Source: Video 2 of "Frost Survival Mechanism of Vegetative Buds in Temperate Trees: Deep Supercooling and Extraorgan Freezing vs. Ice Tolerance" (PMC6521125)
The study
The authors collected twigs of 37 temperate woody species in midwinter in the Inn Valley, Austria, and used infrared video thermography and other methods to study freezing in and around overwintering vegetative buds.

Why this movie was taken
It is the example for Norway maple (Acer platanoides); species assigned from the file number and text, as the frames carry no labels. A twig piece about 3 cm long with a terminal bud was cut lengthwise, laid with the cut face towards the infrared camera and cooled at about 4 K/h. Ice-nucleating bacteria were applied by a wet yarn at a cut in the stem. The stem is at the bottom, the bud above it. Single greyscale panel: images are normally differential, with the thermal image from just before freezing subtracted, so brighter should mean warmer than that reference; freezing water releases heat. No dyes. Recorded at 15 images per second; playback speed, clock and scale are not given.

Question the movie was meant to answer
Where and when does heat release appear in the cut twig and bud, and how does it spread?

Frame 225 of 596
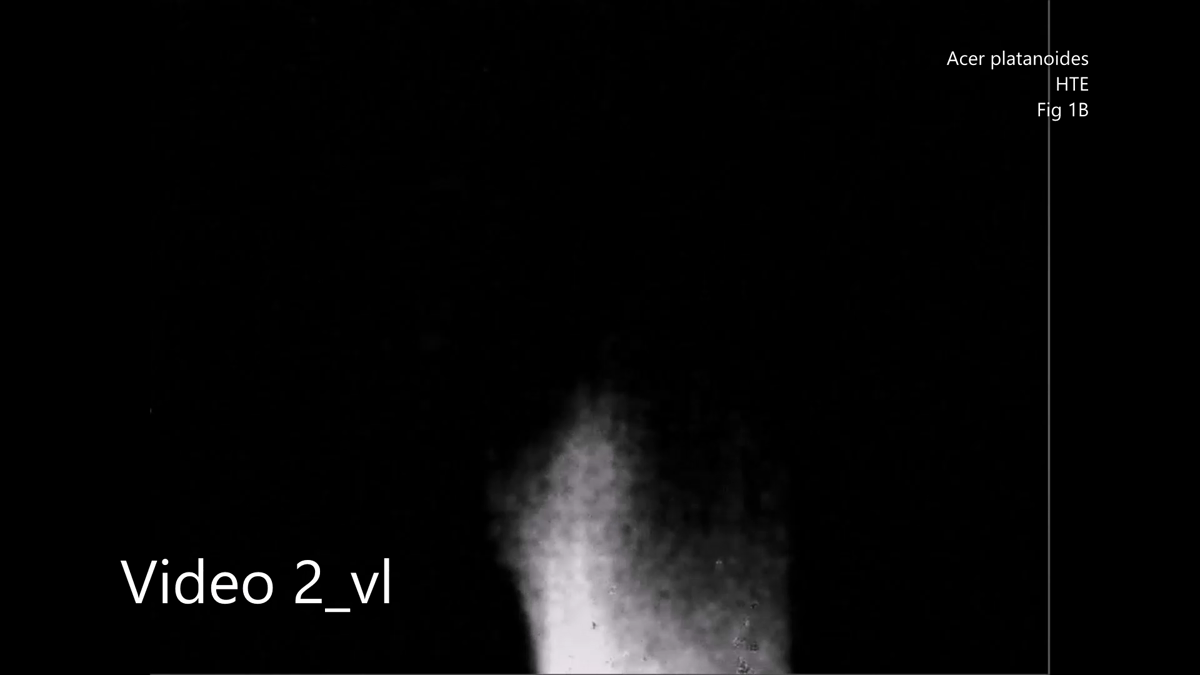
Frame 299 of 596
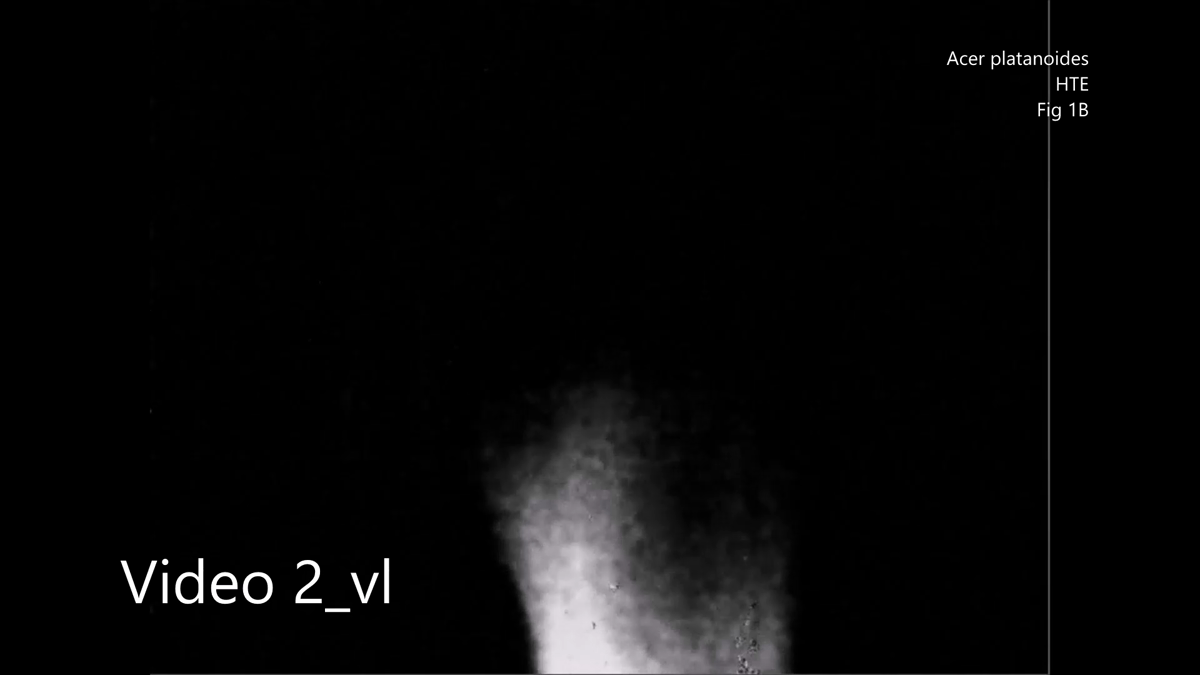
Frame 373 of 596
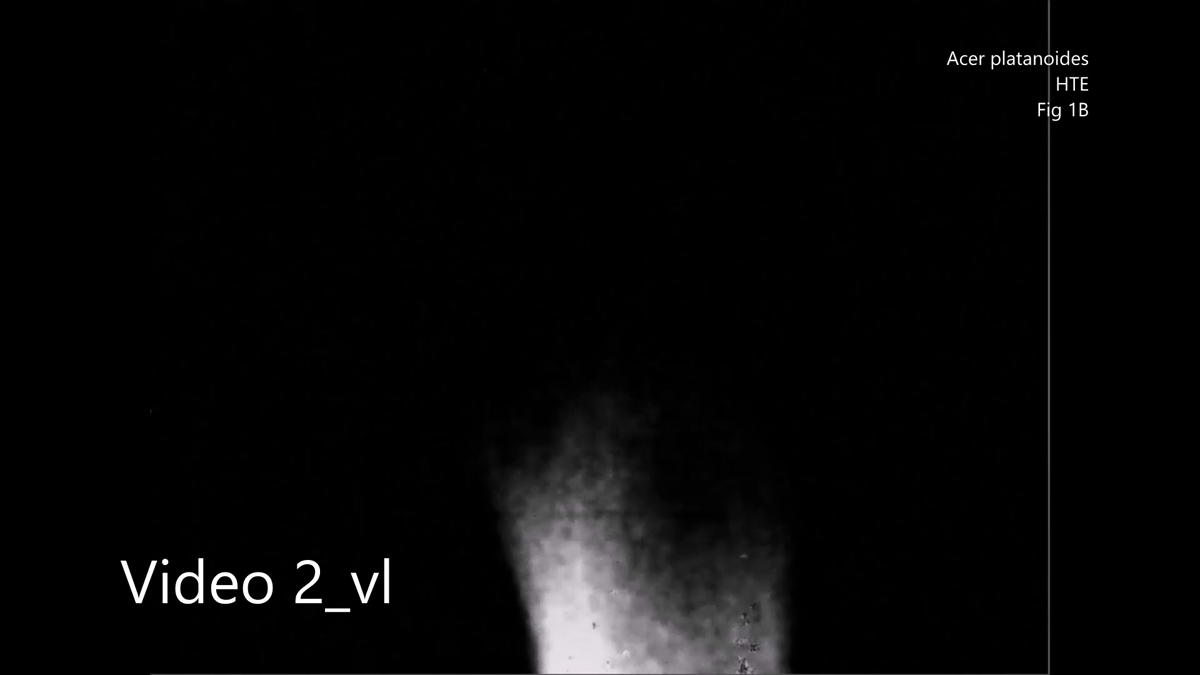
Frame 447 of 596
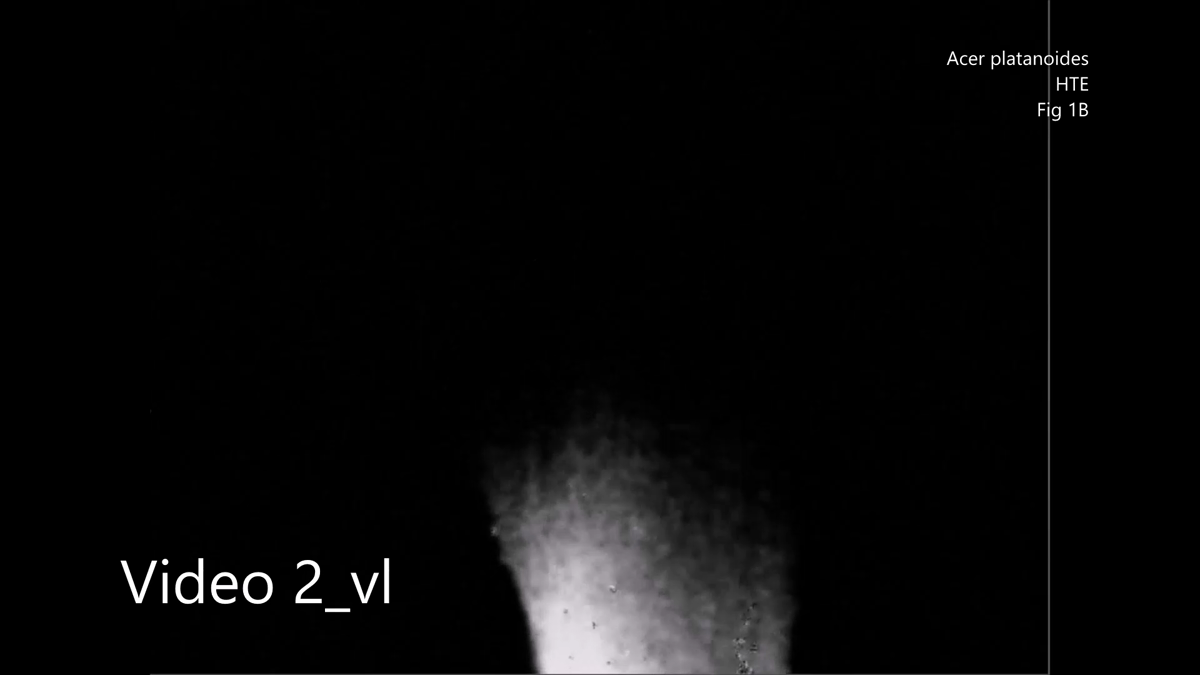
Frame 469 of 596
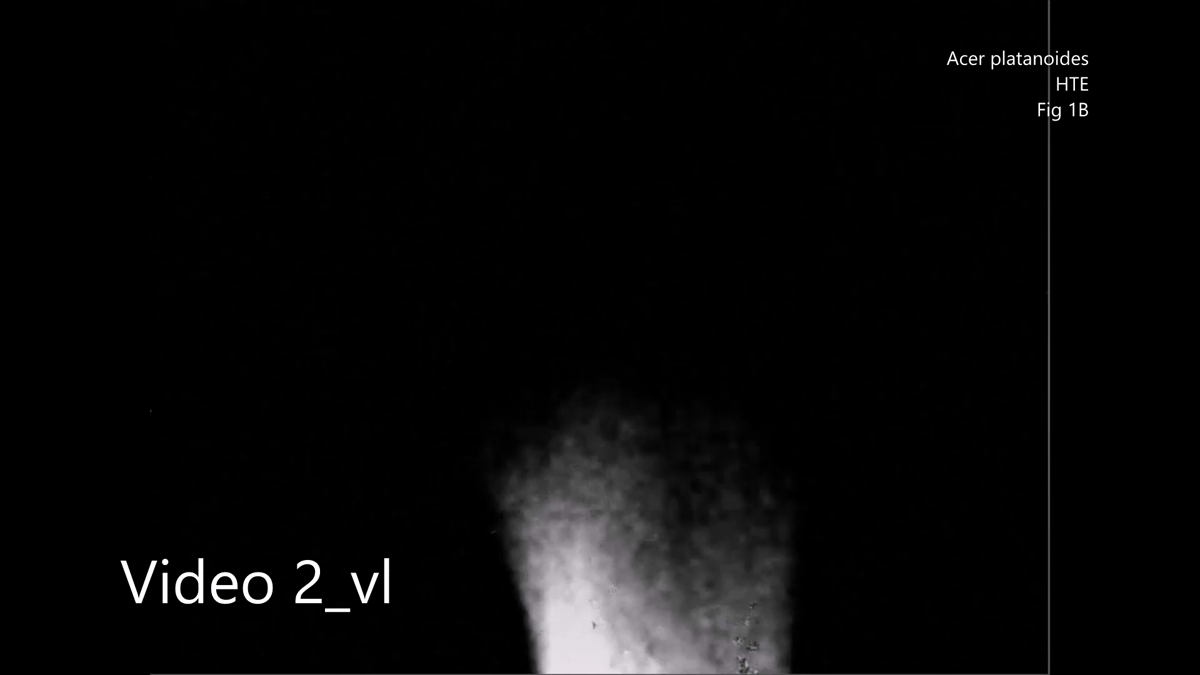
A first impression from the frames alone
Freezing heat from both sides of the stem stops at nearly the same height below the bud, and the bud shows no exotherm. The first flank's warmth reaches just below the bud by about frame 225-240 and gains almost no height afterwards. The far flank climbs much later and by frame 593 ends at nearly the same level, in a common dome-shaped edge. Two fronts separated by hundreds of frames would be unlikely to run out of freezable sap at one height by chance, so a shared anatomical limit on ice spread is likelier (inference). In other woody species, stem ice stopping below a supercooled bud is established. The cause is unseen here, and the widened display range could hide weak bud freezing.

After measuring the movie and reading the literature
Freezing heat stops below a maple bud
In one cut maple twig, freezing heat ran up one side of the stem and halted below the bud, then warmed the other side later; the paper already reports that an ice barrier kept the bud unfrozen, and the matching height of the two sides is weak evidence.

What could not be tested comes first. The movie has one twig, clipped and rescaled brightness, and no view of ice. It ends before the second front has stopped.

A bud on a frozen twig survives if stem ice does not grow into it. Here the first freezing runs up the left flank as a narrow lobe, reaches 85-95 px above the frame bottom by frames 212-240, and then gains no height while the stem base stays warm. That halt is clear, in one of the two flanks.

The right flank stays near 28-42 px until about frame 500 and then extends upward. At the faint 20-grey contour the last frame gives 84 px on the right and 88 on the left, so the reader's common dome is there. But the right edge was still climbing, from 71 at frame 578 to 84 at frame 593. At 60 grey it reaches only 49, against the left's earlier peak of 81. Relative to its own base its half-height is 43, against 69 for the left at frame 240 and 44 for the receded left at the end. Conduction and the display threshold could therefore draw much of the common dome. The argument that two fronts would not stop at one height by chance loses most of its weight.

The bud box stays at background throughout. The same type of measurement gives 202 against 1.1 in ice-tolerant pine, and 140 against 16 when the maple bud freezes later in Video 3, so ordinary bud freezing would be seen. Slight warming below the clipped floor would not. Birch also halts below the bud (1 of 1 comparable movie), with a small late extension and no delayed second flank.

The source paper states the main result, with this movie as its example: the ice wave stopped below the bud, and an ice barrier kept it out. Its Fig. 1B prints both the one-sided lobe and the later dome, and gives -1.5 C for the stem and -26.8 C for the bud. Spruce behaves similarly, the wave stopping approximately where differentiated vascular tissue ended; cranberry has a seasonal barrier at the bud base.

So the halt and the unfrozen bud are real and already published. The cause of the halt, whether a barrier or the end of conducting tissue, is untested here. What remains new is a delayed second flank approaching a similar faint contour in one twig, which is not enough to show a shared anatomical limit. Fixed-range data from several twigs, followed until both flanks stop, would decide it.

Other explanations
1. Heat conduction and display threshold make the common dome (about 55% as main cause of the equal height; about 8% as cause of the halt). For: smooth profiles, shared fluctuations (r = 0.80), agreement at 20 grey but not at 60 grey or against the left's peak. Against: the right profile extends as well as brightens, and the early left lobe really advances then halts. No simulation or fixed-range data, so not decided.
2. End of conducting or freezable tissue, rather than a dedicated barrier (about 40%, overlapping with the best explanation). For: in spruce the ice wave stopped approximately where differentiated vascular tissue ended. The movie cannot separate the two.
3. Weak bud freezing hidden by clipping: about 3% for the young shoot, about 15% for the scales. For: clipping. Against: the later bud exotherm shows freezable water was left.
4. Range change fakes the halt: about 3%. Against: the left base stays at 195-232 grey in frames 190-592, with no advance.

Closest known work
Nearest: PMC6521125 (source, opened): same specimen and same conclusion; what is left is only the delay and approximate shared height of the two flanks.
PMC5725666 (Picea abies, passages opened): ice wave stopped below each of three buds, approximately where differentiated vascular tissue ended, and buds froze individually later. Different species; flank timing not mentioned in the passages read.
PMC9115472 (cranberry, passages opened): ice stops at the bud base in September and January, barrier absent in May; ice began in the bud minutes later, unlike here.
PMC6618773 (Alnus alnobetula, not opened, abstract opening only): internal ice barrier below deep-supercooled buds.

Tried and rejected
Could not be run: fixed-range raw temperatures, replicate twigs, frames beyond the movie's end, direct ice imaging, a conduction model with true scale. Run and against the shared-level claim: base-normalised heights and the 60-grey threshold, and whether the right front had stopped (it had not). Run and for the halt: bud-box positive controls in Videos 1 and 3. Clock: the +9 s panel resembles about frame 190 (about 15 frames/s), which would put 49 s after the movie's end; if so, Fig. 1B's similar dome hints that the right flank went no higher, but the clock is unsettled. Searches for one-sided or sector-wise twig freezing found no match in titles or abstracts; an Acer search added nothing.

